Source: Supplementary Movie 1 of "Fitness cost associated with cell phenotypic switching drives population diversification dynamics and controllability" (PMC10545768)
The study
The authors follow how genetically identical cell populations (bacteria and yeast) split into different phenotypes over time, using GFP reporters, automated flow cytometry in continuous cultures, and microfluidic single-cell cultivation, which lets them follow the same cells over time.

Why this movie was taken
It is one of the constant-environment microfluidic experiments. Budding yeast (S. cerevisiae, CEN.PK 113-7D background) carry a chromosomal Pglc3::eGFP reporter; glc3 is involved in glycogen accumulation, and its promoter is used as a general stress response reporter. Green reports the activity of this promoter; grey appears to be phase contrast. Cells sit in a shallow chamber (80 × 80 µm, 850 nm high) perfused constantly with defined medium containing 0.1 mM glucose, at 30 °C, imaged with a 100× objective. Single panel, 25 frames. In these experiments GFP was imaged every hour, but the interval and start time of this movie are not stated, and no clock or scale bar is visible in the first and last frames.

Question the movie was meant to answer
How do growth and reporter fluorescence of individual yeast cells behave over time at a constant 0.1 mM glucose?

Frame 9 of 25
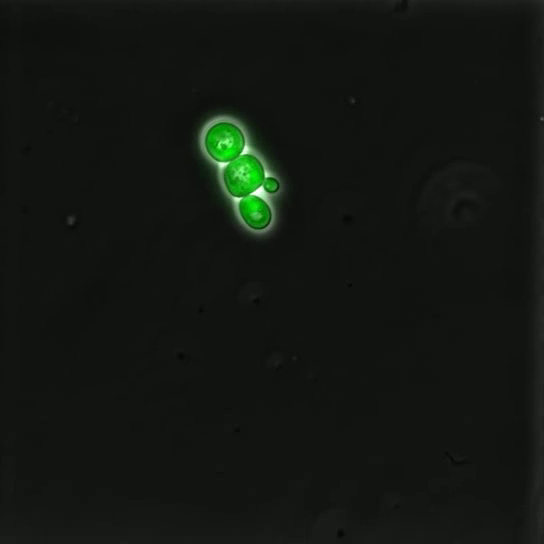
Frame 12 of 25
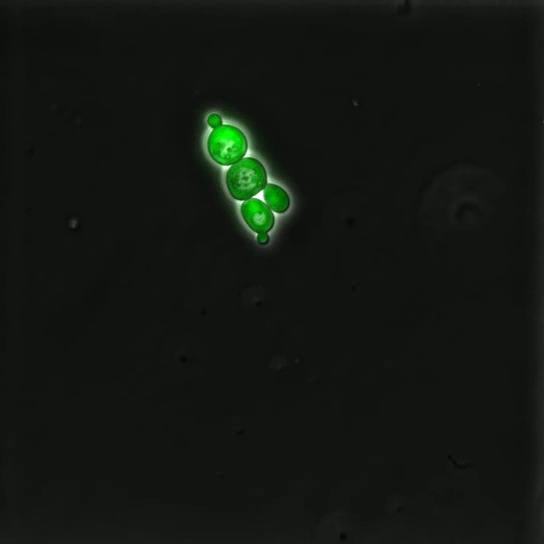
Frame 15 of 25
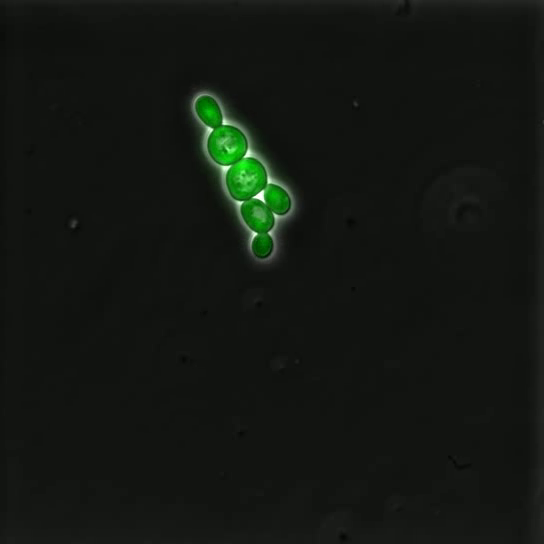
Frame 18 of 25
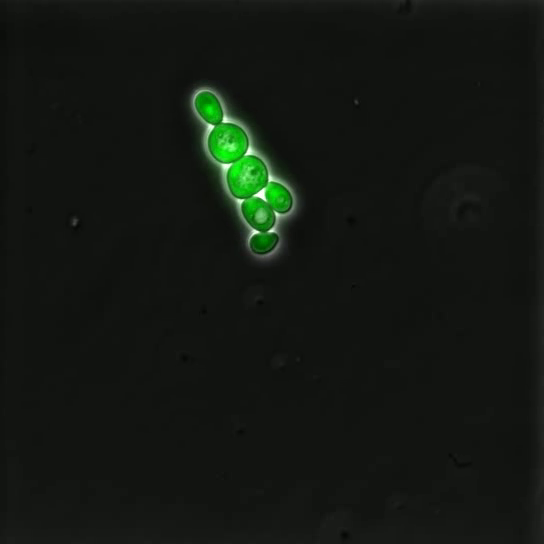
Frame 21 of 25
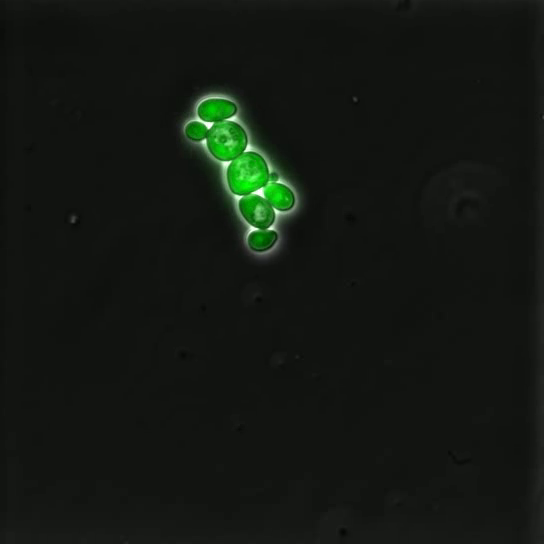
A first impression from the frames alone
Reporter peaks around bud emergence, then falls as the bud fills: a possible charge-and-discharge cycle. Seen: the outer and end cells brighten over frames 9 to 11, reach a maximum at the pointed-tip stage, then dim as buds grow. The outer cell repeats this with a peak at frame 19, and the middle mother is bright through frames 18 to 21 before it dims. In frames 9 to 11 the middle cell, already filling a bud, dims while its neighbours brighten, so a common exposure change cannot explain it. Sharing eGFP into the bud can explain the fall, but the rise just before budding in cells that barely enlarge needs net synthesis or a change in brightness per molecule. GLC3 serves glycogen storage, and in other slow-growing yeast reserves are built in G1 and used around Start. Inference: Pglc3 may be gated by the cell or metabolic cycle even at constant glucose, so part of the apparent heterogeneity would be phase and not phenotype.

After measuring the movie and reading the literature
Stress reporter peaks at budding, mostly from sharing
In three slowly dividing yeast cells, the green stress signal rose before and fell after all five bud appearances; the fall is mostly green protein passed into the bud, and about half or more of each rise was shared by cells not about to bud, so control of the stress gene by the cell cycle is not shown.

Three yeast cells sit in constant 0.1 mM glucose. Does their Pglc3 stress reporter charge before each bud and discharge after it? The decisive tests (a constitutive second colour, unstable GFP, brightness calibration) cannot be run on this paper's movies, so the cause stays untested. What can be measured is green minus red per cell and bud.

The pattern is real, in 5 of 5 bud events and 3 of 3 mothers. The outer mother climbs from 140 to 182 over frames 8 to 11, peaks at the pointed-tip stage and falls to 116 by frame 14; it repeats with 166 at frame 19 and 102 at frame 23. End and middle mothers behave alike. Random bud timing seldom does this (p=0.0004 raw, 0.017 relative), though touching cells are not independent and an early bright frame shows a peak without a bud.

The falls are mostly sharing. In 5 of 5 events the mother-plus-buds sum changes far less (-0.19 to +0.12 log) than the mother's total (-0.25 to -0.45). The match is imperfect: four of five buds hold up to 9 points more GFP than their estimated volume share, and the middle family's sum falls 21% over frames 11 to 13.

The rises are less clean. The first reader excluded a common brightness change because the middle cell dimmed while neighbours brightened. Counting its bud, that family brightened too (+0.14). Families not about to bud rose in every pre-bud window, matching 45-100% of the rise; the excess is positive in 4 of 5 events and largest in one cell. With a free brightness factor per frame, unbudded phases gain an extra 0.031 log per frame (p about 0.015), whatever division frames I assume. Without that factor there is no effect, and without the middle family it vanishes under the main assignment.

Other movies lean towards the fall but decide nothing: five weak events in Movie 2 and one near-saturated pair in Movie 3.

The paper does not align the reporter to budding. It shows a population mean for this condition and says such cells stop growing, while these three cells made five buds. The nearest published result is an unregulated reporter made fastest around START and slowest around budding (PMC9970877); stress signatures reflecting G1 enrichment are also known (PMC4265054).

I conclude that the oscillation is confirmed in these three cells, mainly from accumulation, sharing with the bud and common brightness changes (inferred, about 70%). Promoter gating is an unproven remainder. The practical caution is to read single-cell Pglc3 levels in slow cultures per mother-bud pair.

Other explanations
Chances below are for each being the main cause, except where stated.
1. Pglc3-specific gating by cell or metabolic cycle. For: residual unbudded excess; storage sugars rise in G1 and fall at S at low sugar flux (review PMC10309209). Against: needs frame-gain fitting, depends on family B, no second reporter, not needed for the falls. About 10%.
2. Global protein-synthesis waves. For: an unregulated reporter is made fastest around START and slowest around budding (PMC9970877). Against: not measured here; that study also has a second wave in S/G2/M, which this movie does not resolve. About 10% as main cause; more likely than 1 as source of any real excess.
3. Frame-wide brightness, focus or exposure alone. For: common steps of 10-25% include cells making no bud. Against: mothers move in antiphase; the A/B family ratio rises about 40% from f9 to f12. About 5%.
4. Brightness per molecule (pH, maturation) or flavin autofluorescence. For: flavin cycles locked to division in CEN.PK single cells (PMC6303410). Against flavin: dim Movie 2 cells give only a few units versus 100-180 here, at other glucose. pH cannot be excluded. About 5%.
5. Segmentation, saturation, vacuoles. Against: whole-cell totals show the same mother falls in 5 of 5 events and masks were inspected. Under 5%.

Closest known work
Nearest: PMC9970877 (opened in passages): single budding yeast, reporter from an unregulated promoter; production peaks around START, lowest around budding, second wave in S/G2/M; cites a TEF1-promoter result peaking in G1. Same: phase of the rise. Differs: constitutive promoter, richer media, production rate derived. Left as new: only that a stress promoter reporter's LEVEL in three cells at 0.1 mM glucose follows budding.
PMC10309209 (opened): review; trehalose and glycogen rise in G1, degraded on S entry at low sugar flux. Differs: metabolites in synchronised cultures.
PMC4265054 (opened): slow-growth and stress expression signatures mainly reflect cell-cycle redistribution, chiefly more G1. Same: apparent stress state can be phase. Differs: bulk transcripts.
PMC6303410 (opened): flavin cycles locked to division, CEN.PK single cells. Differs: autofluorescence.
PMC9678356 (opened): stress activation of Msn2 only weakly related to cell-cycle phase, under salt; speaks against strong gating.
PMC3348152 (opened): TSL1-GFP bet hedging tied to age and slow growth; notes cell cycle as a source of variation.

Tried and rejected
Distance-based segmentation merged cells; replaced by seeded watershed with corrected masks. Linear constant-versus-gated synthesis fit: rates degenerate with free frame gains, residual autocorrelation 0.6-0.76, so its F value was not used; replaced by a log-linear test with circular-shift null, then stressed by changing division frames and leaving families out. Background pixels as exposure reference: clipped constant, uninformative. Movie 2 automatic alignment: 31-62% of cells unlinked per step and only 5 usable events, a weak test and not a negative result. Searches for a GLC3 reporter with cell-cycle timing found none, within openly licensed papers only.

